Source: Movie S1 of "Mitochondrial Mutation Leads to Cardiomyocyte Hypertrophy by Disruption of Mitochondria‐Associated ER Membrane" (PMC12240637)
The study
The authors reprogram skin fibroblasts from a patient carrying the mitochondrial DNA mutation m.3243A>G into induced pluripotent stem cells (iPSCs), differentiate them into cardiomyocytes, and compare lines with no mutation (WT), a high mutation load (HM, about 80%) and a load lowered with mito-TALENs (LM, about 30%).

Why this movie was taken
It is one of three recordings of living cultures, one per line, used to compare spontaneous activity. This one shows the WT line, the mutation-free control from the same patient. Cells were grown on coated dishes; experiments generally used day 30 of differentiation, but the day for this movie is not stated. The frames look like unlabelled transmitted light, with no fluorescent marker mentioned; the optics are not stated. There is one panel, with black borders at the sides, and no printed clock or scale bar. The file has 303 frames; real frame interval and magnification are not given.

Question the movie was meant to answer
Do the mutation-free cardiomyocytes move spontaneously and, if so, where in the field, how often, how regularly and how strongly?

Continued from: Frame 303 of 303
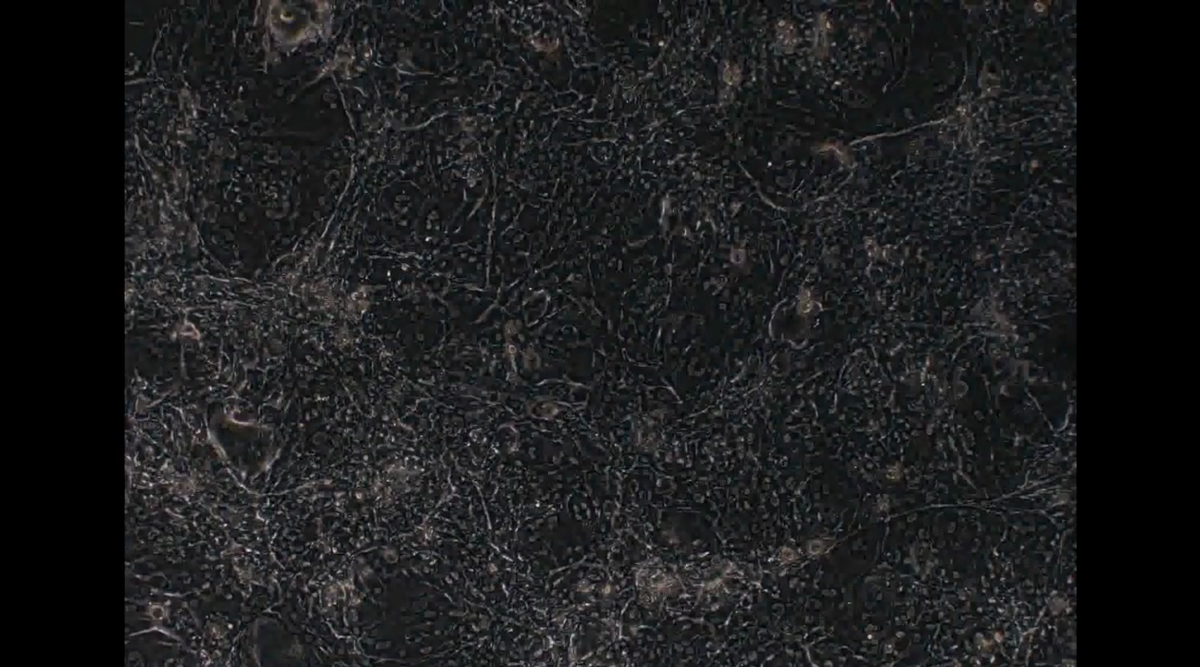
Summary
Immature iPSC-derived cardiomyocytes generally depolarise spontaneously. Calcium entry and release make sarcomeres shorten, gap junctions pass excitation to neighbours, and ATP powers cross-bridge cycling and the calcium pumping needed for relaxation. A beat should therefore pull connected tissue inward and let it recoil.

That is what the mutation-free sheet does, on a scale hard to see by eye. After a few repeated opening frames, small bodies and fibres move toward several fixed centres and back 15 times, with shortening greatest near frames 14, 34, 55, 74, 94, 115, 136, 155, 175, 197, 216, 235, 257, 276 and 295. The centres include dense tissue beside the triangular gap, the margin of the sparse area above it, a patch near the large lower clump, tissue beside the cavity-like structure, the lower right and clumps along the upper edge. The strands and piled-up cells above the gap hardly move, and the gap's upper rim changes in tone without following the beat. Whole-field changes in sharpness recur every 12 frames through video encoding, separately from the cells' 20-frame rhythm. No lasting remodelling is evident.

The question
Yes, the mutation-free cardiomyocytes move spontaneously. Where: in several patches across the field, each drawing inward while the tissue between them stretches slightly. How often: about once every 20 frames; the real interval, and so the rate per minute, is unknown. How regularly: intervals average 20.1 frames and vary by about 1 frame, close to what video encoding itself could add. The tissue is shortened for about half of each cycle. How strongly: most tissue moves very little, and the strongest patches move only about a tenth of a small cell body's width or slightly more. Beat-to-beat strength looks steady, but encoding limits finer comparison. Displacement is not force, because adhesion and non-muscle cells restrain the sheet. One recording cannot show an effect of mutation load.

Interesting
First, the patches do not beat in perfect unison. The clumps along the upper edge shorten and relax about 2 frames before the tissue beside the gap, and the order of patches agrees between the two halves of the movie. The lead is clear; its cause is a guess. Excitation may arrive from that side, or calcium may become force sooner there. In other iPSC-cardiomyocyte sheets, excitation crossed in one direction while contraction began at several sites [PMC7511828]. Voltage and calcium mapping of this field would decide.

Second, the most conspicuous landmarks are among the stillest parts of the sheet. Strands and piled-up cells could be non-muscle tissue, or could lie where opposing pulls cancel. The stillness is clear, the reason unknown. Staining for troponin, fibroblast markers and connexin-43, or cutting strands by laser and measuring recoil, would help.

Third, the companion recordings beat more slowly per frame: about every 39 frames in the high-mutation line and every 36 in the low-mutation line. The high-mutation patches move about as little as these and stay shortened for about a third of the cycle, while the low-mutation sheet moves more than ten times as far. Strength therefore does not simply follow mutation load here. Unknown frame intervals, attachment and cell density make this a lead only. In other work, cardiomyocytes carrying a high but not the highest load of this mutation also beat [PMC5386384], so beating by itself does not show that a line is free of it. Timed recordings of replicate dishes, with matched density and troponin counts, would test a true difference in rate.

